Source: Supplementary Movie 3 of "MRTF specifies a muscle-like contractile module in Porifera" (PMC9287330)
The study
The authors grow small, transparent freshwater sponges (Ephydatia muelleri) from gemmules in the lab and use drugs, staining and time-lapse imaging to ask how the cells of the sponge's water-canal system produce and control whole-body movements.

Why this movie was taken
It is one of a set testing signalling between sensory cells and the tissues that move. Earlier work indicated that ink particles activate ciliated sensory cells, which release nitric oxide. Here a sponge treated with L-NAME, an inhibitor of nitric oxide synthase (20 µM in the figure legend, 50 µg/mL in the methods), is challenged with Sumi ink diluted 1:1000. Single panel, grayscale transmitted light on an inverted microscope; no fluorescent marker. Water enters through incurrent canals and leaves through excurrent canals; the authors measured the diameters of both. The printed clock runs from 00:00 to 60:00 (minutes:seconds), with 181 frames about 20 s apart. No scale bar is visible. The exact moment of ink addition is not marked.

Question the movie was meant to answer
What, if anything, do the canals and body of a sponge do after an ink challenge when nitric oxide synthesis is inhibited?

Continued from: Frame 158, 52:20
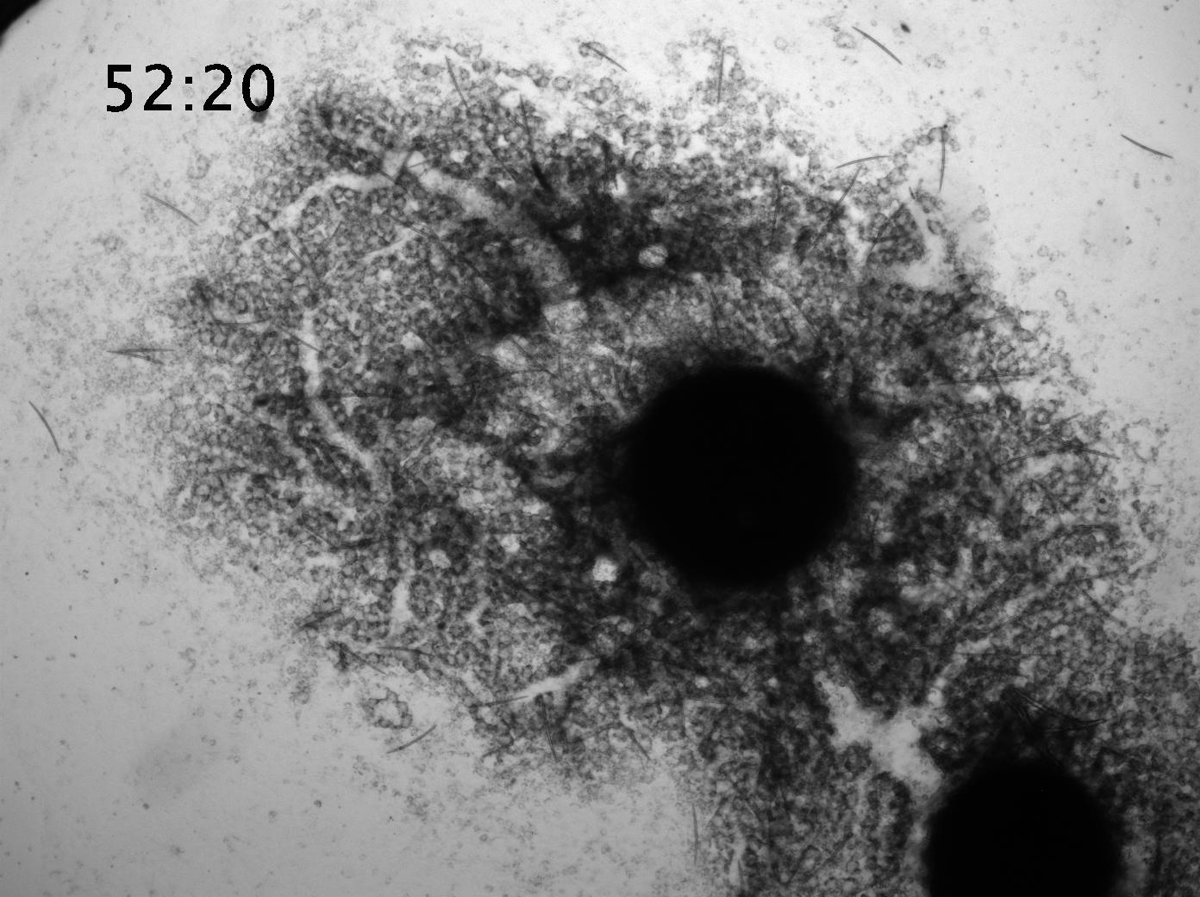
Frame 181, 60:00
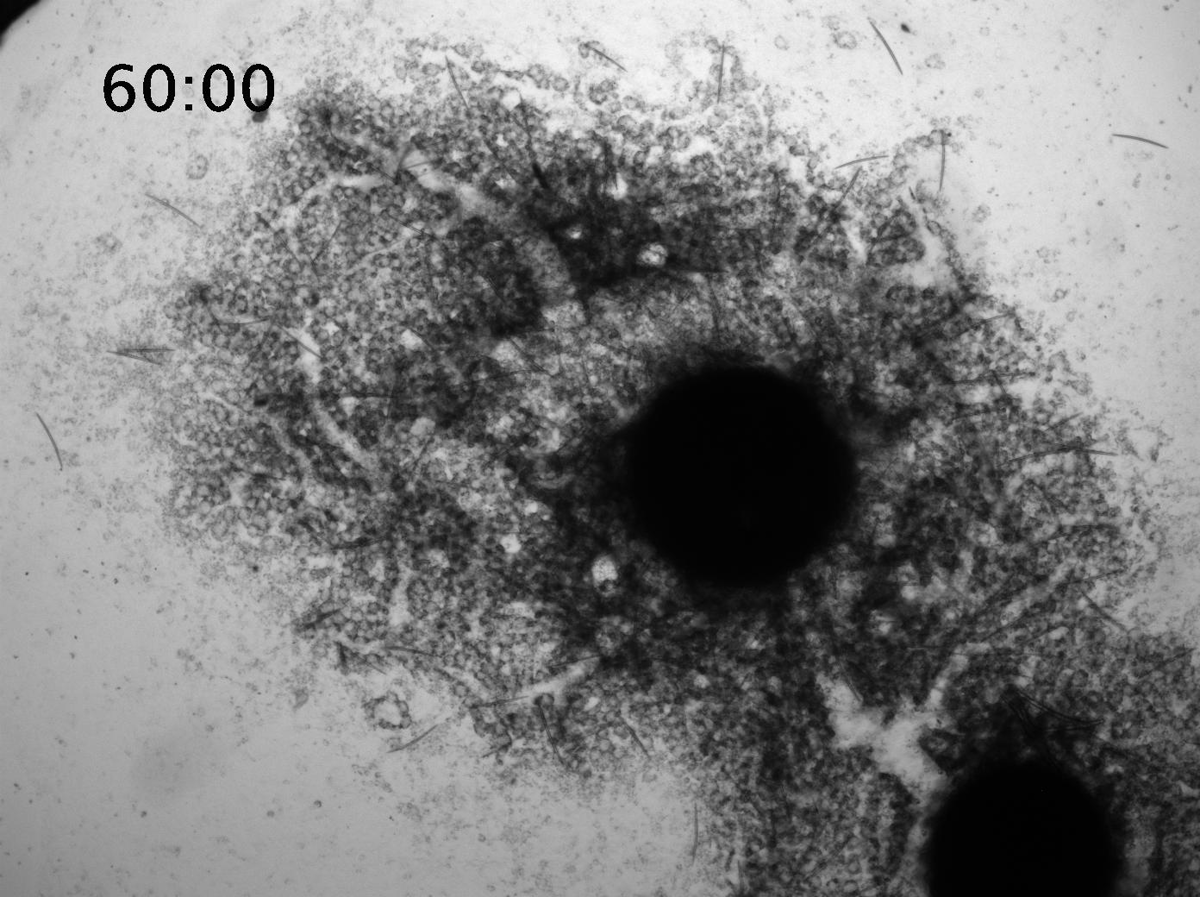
The sponge ends the hour without a visible body-wide sneeze, although parts of its far lobe tighten. The long canal there becomes pinched midway, and the trunk's side branch narrows and loses its outer reach, reversing the extension seen at 52:20. The trunk itself holds its width. Just outside the long canal, a thin channel becomes traceable, probably the arching one that had nearly vanished. Narrowing beside reopening fits pinacocytes contracting locally and moving water between neighbouring spaces, though a focus shift could exaggerate it. The possible osculum withdraws almost completely by about 55:00, then partly reappears as a faint lobe by 60:00, so even this strong retraction, or tilt, is starting to reverse.

The wide forked canal by the second gemmule stays open, although its inner arm is now about a quarter narrower than at 00:00. The body edge holds its position, and the far lobe's long canal lies slightly nearer the margin than at the start, by roughly a twentieth of a gemmule's diameter. This is the opposite of the tissue drawing inward, so it is not a late whole-body contraction. Marginal spicules also keep turning. Overall, canal and osculum movement persists under L-NAME while a full inflation-contraction cycle does not appear. That is what a weakened nitric oxide relay would predict, but without an untreated sponge or a marked ink addition, this movie alone cannot establish inhibition.

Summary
The sponge's choanocyte chambers probably pump water from incurrent into excurrent canals toward an osculum, while contractile pinacocytes lining the canals set their width. Flow itself is not visible. At 00:00 the canals are open and the tissue is spread around two gemmule husks. No full cycle of body-wide inflation and contraction follows, and the body edge holds its position throughout. The possible osculum is the most active part: it draws in between about 08:20 and 11:40, extends again by 21:40, varies, broadens by 37:00, retracts from about 41:00 to near disappearance at 55:00, and partly reappears by 60:00. The trunk and the far lobe's long canal widen by only about 15 to 20% by 15:00. The trunk then changes little, while the far lobe's canal slowly returns to about its starting width and is pinched midway at 60:00. The branch of the wide canal by the second gemmule, traceable at 15:00, forms a clear fork by 37:00 and persists, while the inner arm of that canal becomes about a quarter narrower. Many small spaces in the far lobe shrink or fade, but a short canal near the margin between the two husks gradually clears and lasts. Focus shifts may contribute to the fading. Canals and chambers of the far lobe also slide slowly outward past fixed debris.

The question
Under L-NAME, this sponge shows no full sneeze in the hour recorded. It repeatedly retracts and extends its possible osculum, and its canals make slow, small, partly reversible adjustments. In other work, a sneeze runs from osculum contraction to canal inflation, canal contraction and recovery (PMC3890488). The early retraction with slight widening at 15:00 could be a much reduced first part of that sequence, but no contraction phase follows. The frames at 00:00, 15:00, 37:00 and 60:00 show the stable body edge and open canals.

A companion movie (Supplementary Movie 4, L-NAME with thapsigargin) appears to show this same animal, starting in nearly the state seen here at 60:00. There its surface wrinkles from about 8 minutes and the same trunk narrows by roughly 40% within about 25 minutes, before recovering. The canals could therefore still contract strongly under L-NAME, and such a contraction would have been visible here. This fits a block upstream of the contractile machinery. However, ink arrival is unmarked, canal identities are uncertain, and there is no untreated sponge given ink, so spontaneous movement or an ineffective stimulus remains possible.

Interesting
First, a few isolated spicules beyond the chamber-rich tissue turn or travel while nearby ones stay fixed. The one near the possible osculum turns through a large angle and reverses after about 33:00; another appears suddenly at 28:00, swings and then drifts outward. Transport cells carry spicules in other work (PMC6322483), but sudden arrival and reversal also fit loose spicules moved by water. I am confident of the movement, but not of its cause; high-magnification imaging with membrane or actin labels, plus dead-sponge and flow controls, would test it.

Second, parts of one canal change in opposite directions: by the second gemmule, the inner arm narrows while the junction with the side branch widens. Canal tension may be controlled locally, or the tissue may be remodelling as it spreads. I am moderately sure of the difference, less of the explanation. Calcium imaging with width tracking would help.

Third, the possible osculum retracts and recovers without whole-body contraction, so it may be regulated separately or be only the first, uncoupled step of a sneeze. In the companion movie, the projection at this site becomes a hollow, finger-like tube, which strengthens its identity as the osculum. Confidence in true retraction is moderate because tilting could hide it. Side-view imaging with tracer particles, with and without L-NAME or ink, would separate retraction, tilting and altered outflow.

